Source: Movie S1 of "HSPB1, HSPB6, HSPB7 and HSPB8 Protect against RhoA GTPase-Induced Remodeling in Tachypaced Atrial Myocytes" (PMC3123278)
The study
The authors pace cultured HL-1 cells (a mouse atrial myocyte line) with an electric field, at a normal rate (1 Hz) or a fast rate (4 Hz, "tachypacing", a cell model for atrial fibrillation). They overexpress each of ten small heat shock proteins (HSPB1-10) and compare calcium transients.

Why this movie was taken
It is the normal-rate control for the fast-paced movies. The cells were paced at 1 Hz for 8 hours before imaging. The caption names no overexpressed HSPB; the paper's controls got an empty vector, but the caption does not say so for this movie. Green is Fluo-4, a calcium dye, brighter when calcium rises. Single view, spinning-disc (Nipkow) confocal, 40x objective, 37°C; the methods say recording was done during 1 Hz stimulation. 200 frames; the caption states 2 ms intervals, but no clock is printed, so real timing is unsure. No scale bar.

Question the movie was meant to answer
How does calcium signal change over time in normally paced myocytes, in which cells, and by how much?

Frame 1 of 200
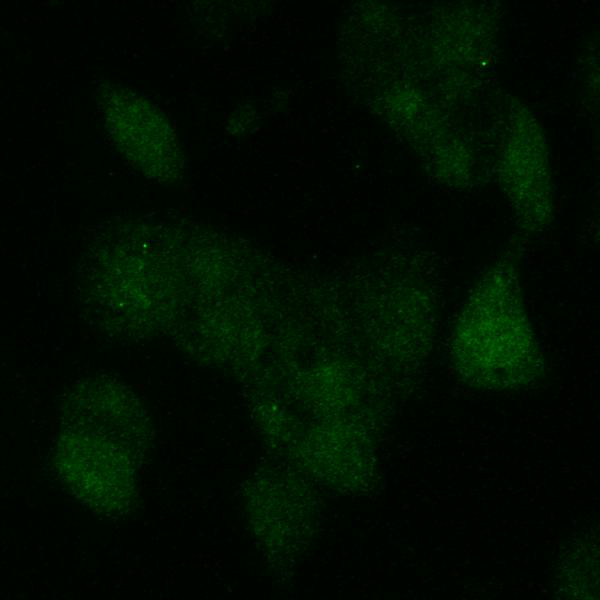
These HL-1 atrial myocytes are probably between beats, with calcium near its diastolic level. Fluo-4 signal is dim and diffuse throughout the confluent cluster, the cell pairs and the isolated spindle-shaped cell, and no cell shows a release front, although a single frame cannot prove rest.

In atrial myocytes generally, each pacing pulse depolarises the membrane and opens L-type calcium channels. The small calcium entry triggers ryanodine receptors to release far more from the sarcoplasmic reticulum, activating the myofilaments. SERCA then pumps calcium back into the store and the sodium-calcium exchanger expels the rest, so Fluo-4 should rise quickly and decay more slowly. Gap junctions can pass excitation between touching cells, but the field can also excite each cell directly, so synchrony alone would not demonstrate coupling.

After 8 hours at 1 Hz, these cells set the normal transient against which tachypacing, which models atrial fibrillation, and HSPB protection are judged.

The tapered cell beside the cluster is brightest, but Fluo-4 is not ratiometric: dye loading, cell thickness and focal plane could explain this as well as higher resting calcium. The informative measure is therefore each cell's change relative to its own baseline.

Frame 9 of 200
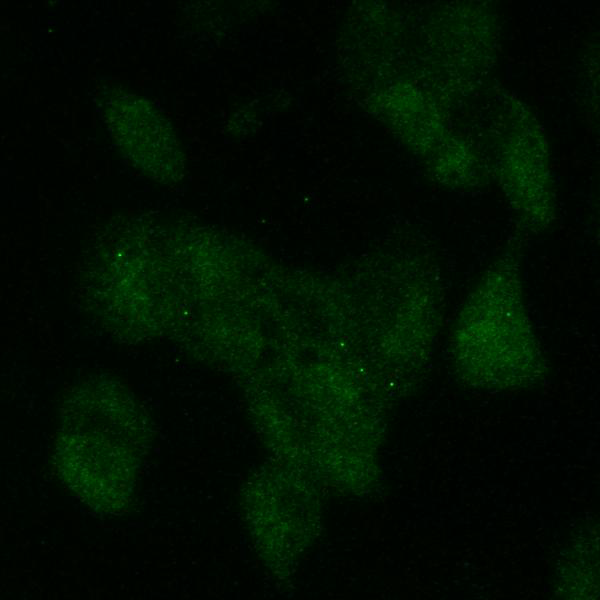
The myocytes remain close to diastolic calcium for most of this interval, with a first faint hint of release in its last frame. Through frame 8, Fluo-4 signal only ripples by a few percent in every cell at once, including the dim fragment near the spindle cell, so this ripple is probably uneven illumination rather than calcium. At frame 9 the confluent cluster, its lower tapering cell and the lower part of the upper group rise slightly above it, while the bright tapered cell beside the cluster, the spindle cell and the lower-left pair do not. The gain is faint, so later frames must show whether it continues.

If it does, the likely cause is a pacing pulse opening L-type channels and the first ryanodine receptors firing. Differences between cells would then reflect unequal excitation thresholds or store content. No wavefront crosses any cell, so nothing here points to spread through gap junctions.

The pinpoint flashes are probably detector noise rather than calcium sparks: they jump position from frame to frame and also appear in cell-free areas.

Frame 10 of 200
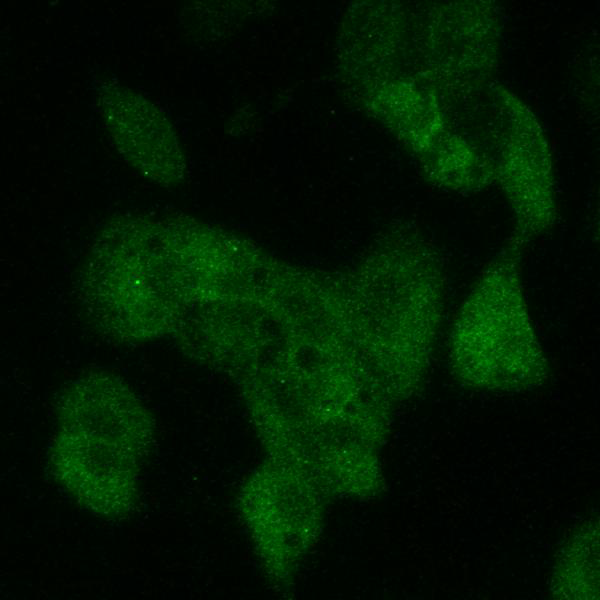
Most of the myocytes now release calcium together, which supports the faint rise suspected at frame 9. In one frame step Fluo-4 more than doubles in parts of the confluent cluster and its lower tapering cell, and nearly doubles in the lower-left pair and the upper group's lower cells. The tapered cell beside the cluster, flat until now, nearly doubles too. The isolated spindle cell joins more weakly, brightening by about two fifths. The dim fragment beside it does not brighten, which argues against a simple lamp change.

Near-simultaneous onset in cells that do not touch fits field excitation, with L-type entry triggering ryanodine receptors. No front is resolved, so gap-junction spread within the cluster is neither shown nor excluded. The spindle cell is evidently excited by the same pulse, so its smaller step suggests slower or weaker release rather than a missed beat.

Dim rounded areas stand out against the brighter cytoplasm. The larger ones are probably nuclei, where calcium often rises later (in ventricular myocytes, PMC6373492), and the small dark ones vacuoles or other dye-excluding bodies.

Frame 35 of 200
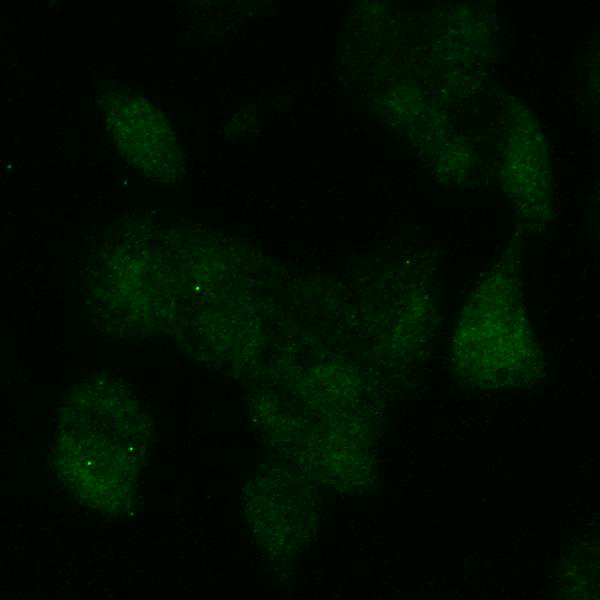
The myocytes peak and then clear the calcium they released, completing one transient. Fluo-4 in the confluent cluster crests around frames 11 to 12, loses half of its gain within about 5 to 10 frames of onset depending on the region, then creeps down to frame 35, as expected when SERCA refills the store and the sodium-calcium exchanger expels calcium. Bleaching or lamp drift alone would not explain this, because other cells follow different courses. The tapered cell beside the cluster reaches a plateau at frames 11 to 14, about 2.4 times its resting level, and is half recovered only near frame 23.

The spindle cell also has a real transient, but a small and slow one: it climbs to about 1.7 times rest, stays there past frame 18, and returns near baseline only by frame 35. Slower release, weaker reuptake or more dye buffering could explain both slow cells.

Several dim rounded areas fill in by frames 14 to 15, and rounded patches then outlast the surrounding signal. This supports their being nuclei, where calcium probably enters and leaves by slower diffusion through nuclear pores.

At 2 ms per frame, most of this decay would take under 30 ms, implausibly fast for HL-1 cells, so the true interval is probably longer.

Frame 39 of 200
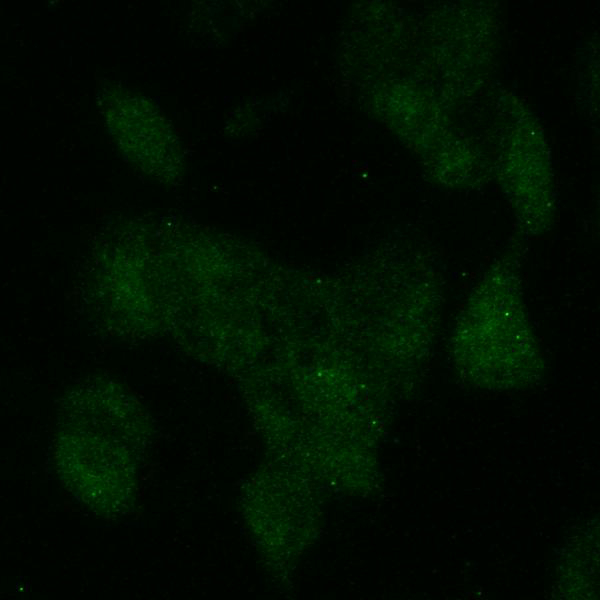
The myocytes stay near diastolic calcium through frame 38, then probably begin a second release at frame 39. Fluo-4 only ripples at first, then rises slightly in one frame step across the confluent cluster, its lower tapering cell and the lower part of the upper group. The bright tapered cell beside the cluster, the isolated spindle cell and the lower-left pair do not rise. This repeats the first beat's order, as expected if a new pacing pulse has reopened L-type channels and triggered ryanodine receptors. The step is small, so later frames must confirm it.

Within the cluster, a rounded area that matched its cytoplasm at frame 38 is dimmer than it at frame 39, consistent with a nucleus that has not yet shared the new cytosolic rise.

If this is the next captured 1 Hz beat, the 30 frames since the first onset imply about 33 ms per frame, not 2 ms. The near-flat signal beforehand suggests the cluster had largely finished clearing calcium.

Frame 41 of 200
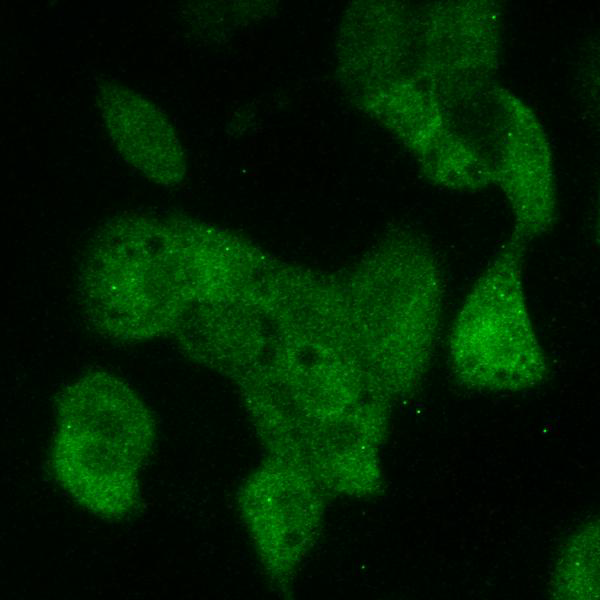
The second calcium release is now clear, confirming the onset suspected at frame 39. Fluo-4 jumps across the confluent cluster, the lower-left pair and the upper group by frame 40, then gains less by frame 41 in the cluster. This fast, slowing upstroke fits ryanodine receptors emptying a limited store as their release flux declines. The cell-free background and the fragment near the spindle cell stay dark, so added haze or offset cannot explain the rise.

The tapered cell beside the cluster misses the faint first step at frame 39 but jumps with the others at frame 40 and is still climbing at 41. Its half-rise therefore trails the cluster by only about a third of a frame, roughly 10 ms if a frame is 33 ms. The lower-left pair trails by about half a frame. Repeated lags suggest stable cell properties, such as slower excitation or weaker coupling of calcium entry to release. The spindle cell releases too, rising about half above rest by frame 41.

Oval areas in the lower-left pair and cluster, probably nuclei, remain dimmer than the surrounding cytoplasm, supporting cytosolic release first and slower nuclear entry. No wavefront is resolved, so gap-junction spread remains untested.

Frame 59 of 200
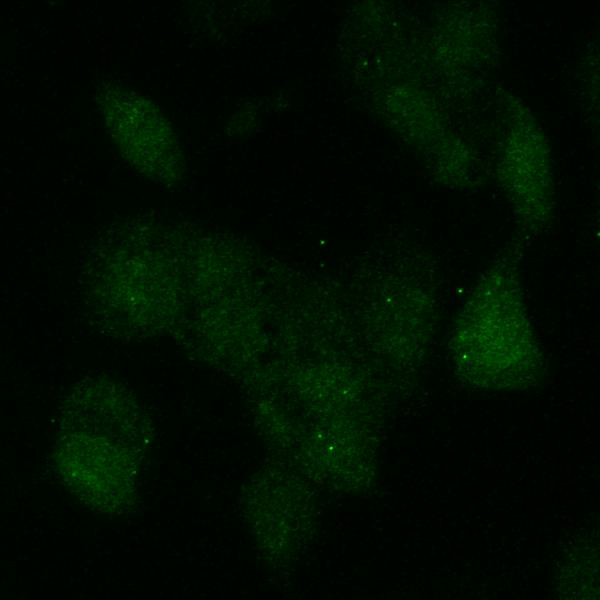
The myocytes are clearing the second calcium release, and no third release begins by frame 59. Fluo-4 in the confluent cluster and its lower tapering cell falls steeply between frames 41 and 47, then declines more slowly. That slowing fits SERCA and the sodium-calcium exchanger removing less calcium as the cytosolic level drops. The tapered cell beside the cluster again stays high longer, keeping more than half its gain to about frame 50, so its delayed recovery repeats from beat to beat.

The isolated spindle cell is slower still. It remains at its maximum until about frame 48, well after the cluster has mostly recovered, and is still above rest at frame 59. Bleaching cannot explain this, because the cell had returned to a similar resting level before this beat.

A dim oval in the cluster, and another in the lower-left pair, fill in by about frames 44 to 45. Rounded patches in the cluster then outlast the nearby cytoplasm through about frame 53, strengthening the case for delayed nuclear calcium.

The tapered cell and the cluster keep their outlines to within a couple of pixels through the beat, so movement contributes little to these brightness changes.

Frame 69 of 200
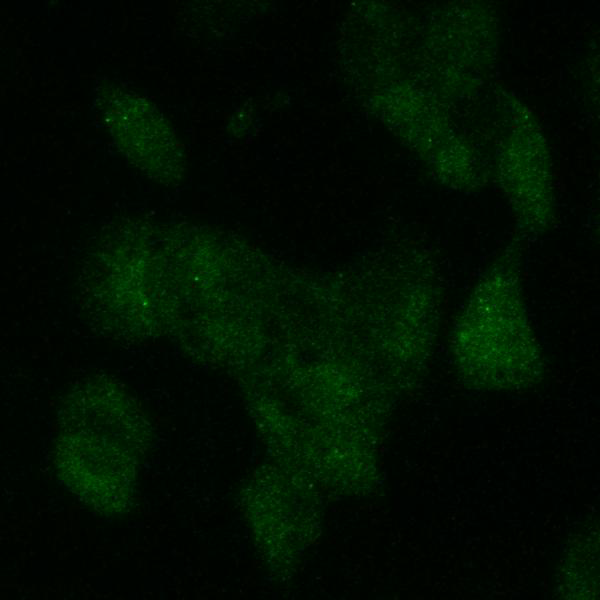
The myocytes finish clearing calcium, then begin a third release on schedule. Fluo-4 in the confluent cluster drifts down only slightly through frame 67, so SERCA and the sodium-calcium exchanger had probably brought calcium close to its diastolic level. The tapered cell beside the cluster and the spindle cell are still completing their slower recoveries and keep dimming to frame 68. By frame 69 the cluster, its lower tapering cell and the lower cells of the upper group have brightened slightly, while the tapered cell, the spindle cell and the lower-left pair have not.

Onsets at frames 9, 39 and 69 are 30 frames apart. Confluent HL-1 cells can also beat on their own (PMC9849166), but such exact spacing in cells that do not touch fits capture of every pacing pulse and, if pacing is 1 Hz, supports roughly 33 ms per frame.

In the lower-left pair, the lower cell's oval has lost its late excess and now roughly matches its cytoplasm. This fits a nucleus that has finished emptying, without yet showing new release.

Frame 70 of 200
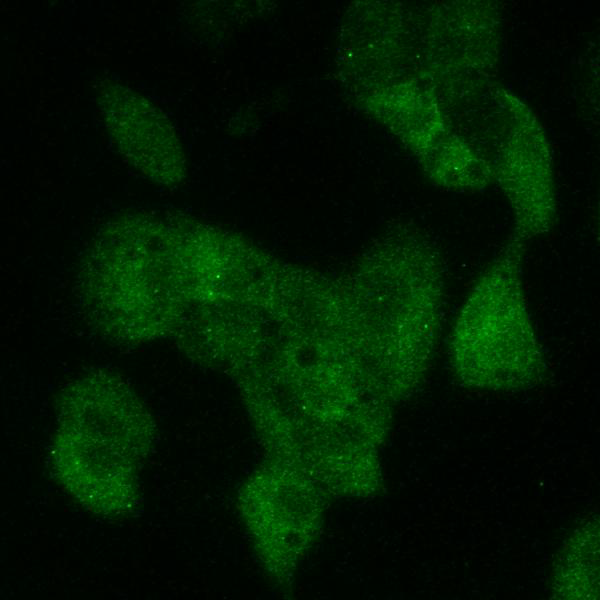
The myocytes' third calcium release is now in its steep upstroke, confirming the onset at frame 69. Within one frame step, Fluo-4 more than doubles in much of the confluent cluster, its lower tapering cell, the upper group's lower cells and a separate cell at the lower-right edge, and nearly doubles in the lower-left pair. The size of this step fits many ryanodine receptors opening almost together after L-type calcium entry, drawing on a store that SERCA has refilled.

The tapered cell beside the cluster missed the faint start at frame 69 but takes this same steep step, so its lag is shorter than a frame. The spindle cell also takes part, rising by about a third. One dim cell within the upper group roughly doubles from a very low level. It probably loaded little dye, and haze from its bright neighbours may supply part of its gain.

A rounded area in the lower tapering cell, probably its nucleus, is dimmer than the cytoplasm around it, as expected if cytosolic calcium rises first.

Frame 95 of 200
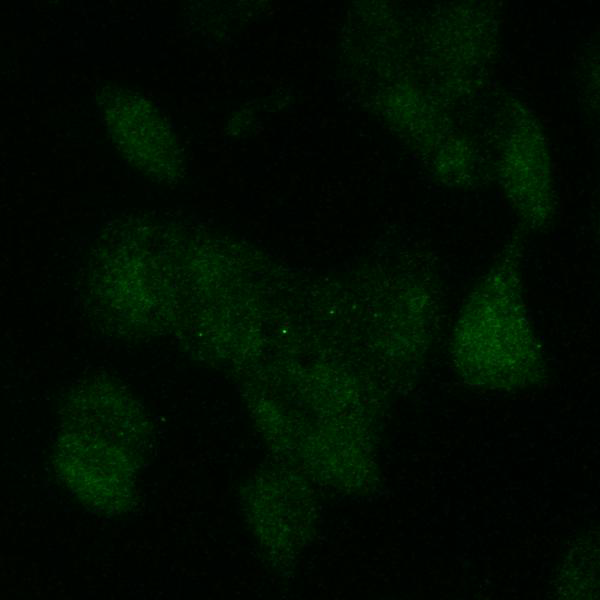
The myocytes are clearing their third calcium release, and no fourth begins by frame 95, consistent with a next onset due near frame 99. Fluo-4 in the confluent cluster is still well above rest at frame 74, falls steeply through frames 78 and 83, then barely changes after frame 87, as expected if SERCA and the sodium-calcium exchanger slow as cytosolic calcium approaches its diastolic level.

Recovery differs between cells. The upper group's lower cells have already lost about half their gain by frame 74, while the tapered cell beside the cluster is still brighter than at frame 70 and stays high to about frame 78. The isolated spindle cell reaches its maximum only around frame 74, about 1.7 times rest, and comes down gradually almost to frame 95. These rankings have now followed all three releases, which favours lasting differences in release, reuptake or dye buffering over chance.

The lower-left pair's dark oval has nearly filled by frame 74, and rounded patches in the cluster outlast nearby cytoplasm at frame 83, again fitting delayed nuclear calcium.

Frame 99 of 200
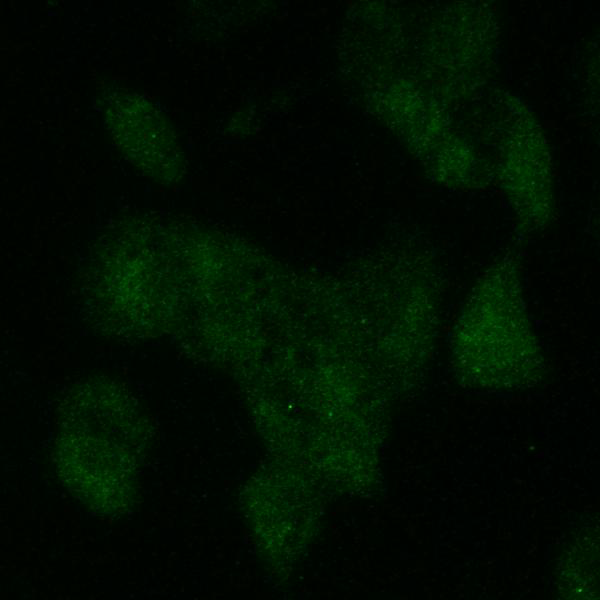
The myocytes sit near diastolic calcium through frame 98, then begin a fourth release at frame 99, as the earlier timing predicted. Fluo-4 only ripples at first, then rises modestly in one frame step across the confluent cluster, its lower tapering cell and the lower part of the upper group. The tapered cell beside the cluster, the isolated spindle cell and the lower-left pair do not brighten, so the onset order of earlier beats is repeating. The step is small, so the next frames must confirm the upstroke.

Four onsets spaced 30 frames apart suggest that each pacing pulse is still captured, with no skipped or extra beat. Probably SERCA has refilled the store and ryanodine receptors have recovered in time for each pulse, as expected of a normal-rate control. The spindle cell, slowest to recover, has also returned to its resting level just before this pulse.

A rounded area within the cluster becomes dimmer than its cytoplasm at frame 99, consistent with a nucleus whose calcium lags.

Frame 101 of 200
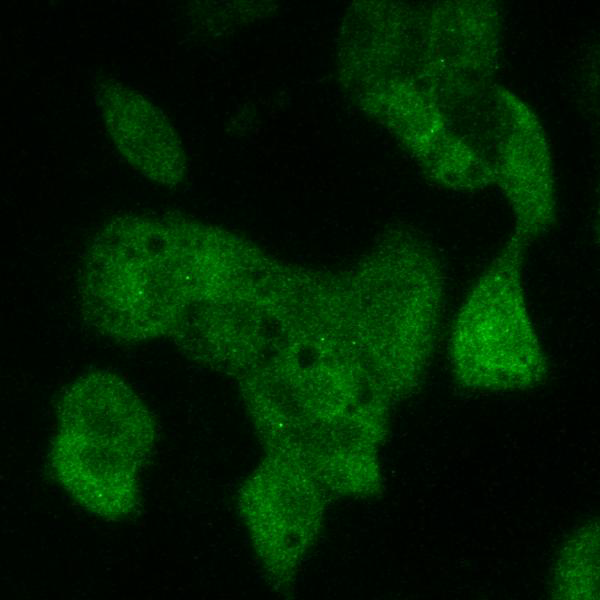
The myocytes' fourth calcium release is now unmistakable, confirming the onset suspected at frame 99. Fluo-4 rises steeply at frame 100 and gains less at frame 101 across the confluent cluster, its lower tapering cell and the cell at the lower-right edge. The lower-left pair, which starts slightly later, still gains strongly at 101. A faint fragment near the spindle cell does not brighten, which argues against a lamp change.

Timing again differs between cells. The upper group's lower cells make most of their gain by frame 100, then nearly level off, fitting their early recovery on the third beat. The tapered cell beside the cluster jumps at frame 100 and is still climbing at 101, so its upstroke has trailed the cluster's by a fraction of a frame on all four beats. Probably its ryanodine receptors are recruited more slowly or its release lasts longer. The spindle cell rises by more than half by frame 101, and the dim cell in the upper group roughly doubles, partly perhaps through its neighbours' haze.

The probable nucleus in the lower-left pair still trails its cytoplasm. No wavefront is resolved, so near-simultaneous field excitation remains the simplest explanation.

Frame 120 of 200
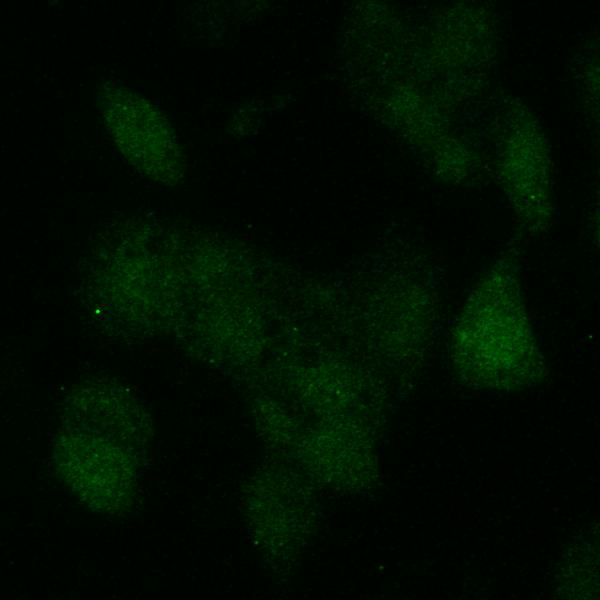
The myocytes are clearing their fourth calcium release, and no early fifth one interrupts recovery by frame 120, as expected if the next pulse is due near frame 129. In the confluent cluster and its lower tapering cell, Fluo-4 drops most by about frame 107 and then only creeps down, the same two-speed decay as before. The upper group's lower cells have dimmed by frame 104, while the tapered cell beside the cluster holds near its peak to about frame 107 and fades gradually through frame 120. Its slow recovery has now followed all four releases.

The probable nucleus in the lower-left pair's lower cell reverses its contrast: darker than its cytoplasm at frame 101, filled by frame 104, and brighter as the cytoplasm empties. That reversal fits delayed nuclear exchange better than fixed dye loading or cell thickness, although Fluo-4 can also fluoresce more strongly in nuclei, which may exaggerate the late brightness. A rounded patch similarly outlasts its surroundings in the tapered cell at frame 117.

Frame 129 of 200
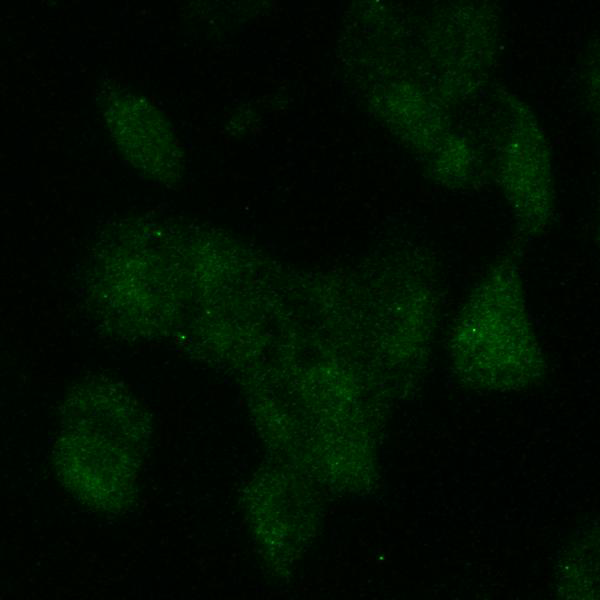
The myocytes finish clearing their fourth calcium release, then probably begin a fifth at frame 129, again on the 30-frame rhythm. Fluo-4 in the confluent cluster only ripples through frame 127. By frame 129 it is slightly stronger in parts of the cluster, the lower tapering cell and the upper group's lower cells, with no gain in the spindle cell or the lower-left pair. The step is small, so the next frames must confirm it.

A rounded area within the cluster, level with its cytoplasm at frame 128, is dimmer than it at frame 129. This suggests new cytosolic release that has not yet reached a nucleus. The probable nucleus in the lower-left pair shows no such change, as expected if that pair has not yet released.

The tapered cell beside the cluster is dimmer than at frame 120 and has not joined. Its slow decay, and the spindle cell's, take up most of the interval between beats, so a faster rate would probably leave them less time to clear calcium; this movie does not test that.

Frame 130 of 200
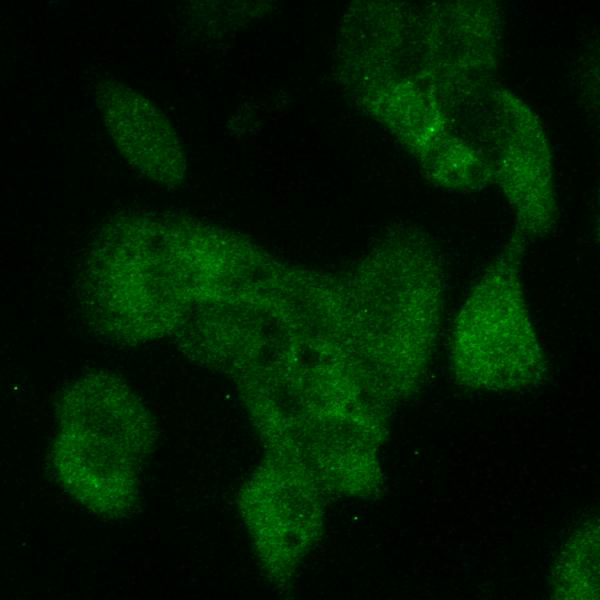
The myocytes' fifth calcium release is now in its steep upstroke, confirming the weak onset at frame 129. In one frame step, Fluo-4 more than doubles in much of the confluent cluster, its lower tapering cell, the upper group's lower cells and the cell at the lower-right edge, and nearly doubles in the lower-left pair. A fifth release on the 30-frame rhythm suggests that SERCA had refilled the store and that enough ryanodine receptors had recovered to fire together.

The tapered cell beside the cluster, absent from the faint start, takes the same steep step, so its lag again amounts to less than a frame. A thin process links it to the crescent-shaped cell of the upper group, which nearly doubles at the same time. That contact could carry current through gap junctions, but no front travels along it. The spindle cell brightens by about a third, so it too is captured, and the dim upper-group cell rises from a very low level.

The probable nuclei in the lower-left pair and lower tapering cell remain dimmer than their cytoplasm, again fitting cytosolic release first.

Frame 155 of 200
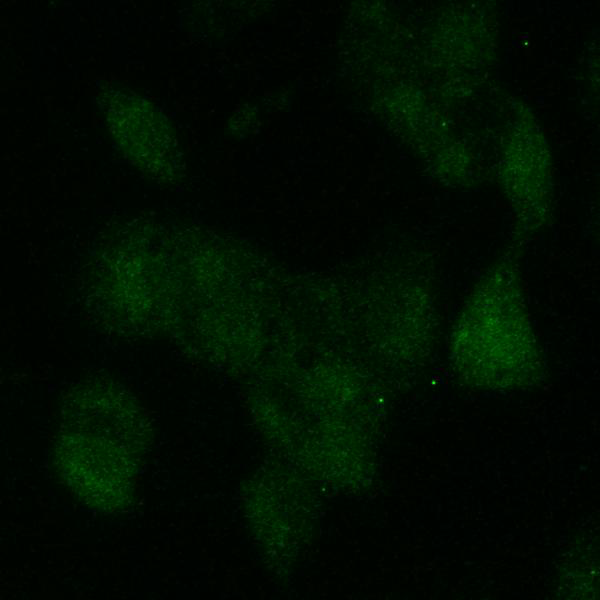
The myocytes are clearing their fifth calcium release, and no sixth begins by frame 155, consistent with the next pulse being due near frame 159. Fluo-4 in the confluent cluster is still well above rest at frame 134, falls most by frame 143, then creeps down, so the two-speed removal expected of SERCA and the sodium-calcium exchanger repeats without obvious slowing.

The tapered cell beside the cluster again holds a late plateau, around frames 131 to 134, and fades gradually through frame 151. The crescent-shaped cell joined to it also brightens after frame 130 and stays high through frame 138, while the upper group's lower cells have already dimmed by frame 134. The two joined cells may share signals through their contact, or simply handle calcium similarly; this movie cannot separate these. The spindle cell touches nothing, yet it peaks near frame 134 and recovers slowest of all, so slow handling does not require such a contact.

Dim rounded areas in the cluster and lower-left pair nearly fill by frame 134. Rounded patches then outlast the cytoplasm in the cluster at frame 143 and in the tapered cell at frame 147, again fitting delayed nuclear calcium.

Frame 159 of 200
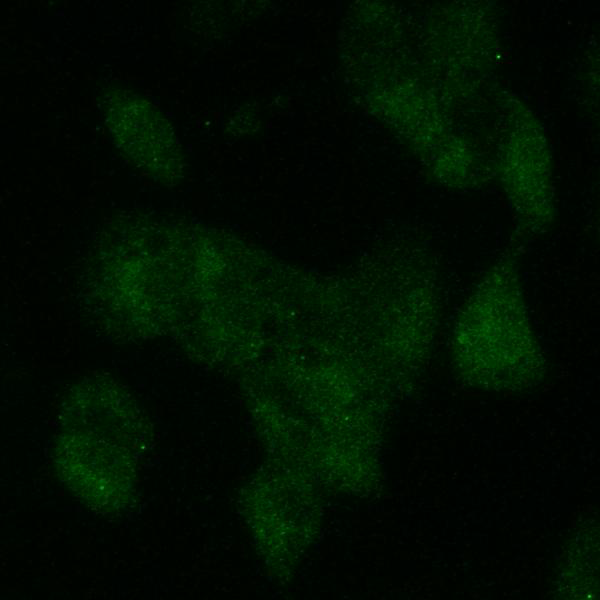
The myocytes rest near diastolic calcium through frame 158, then probably begin a sixth release at frame 159, just when the rhythm predicted. Fluo-4 only flickers at first, then strengthens in one frame step across much of the confluent cluster, its lower tapering cell and the upper group's lower cells. The tapered cell beside the cluster and the spindle cell do not brighten, so a brighter lamp is unlikely. The next frames must still confirm the upstroke.

Six onsets make five intervals of about 30 frames, with no skipped or extra release. The L-type channels and ryanodine receptors have therefore probably recovered enough to answer every pulse. Regular timing does not by itself exclude alternating strong and weak releases, which would require comparing peak heights.

A dim rounded area reappears in the lower tapering cell, consistent with its nucleus lagging new cytosolic release. The lower-left pair shows no equally clear change yet.

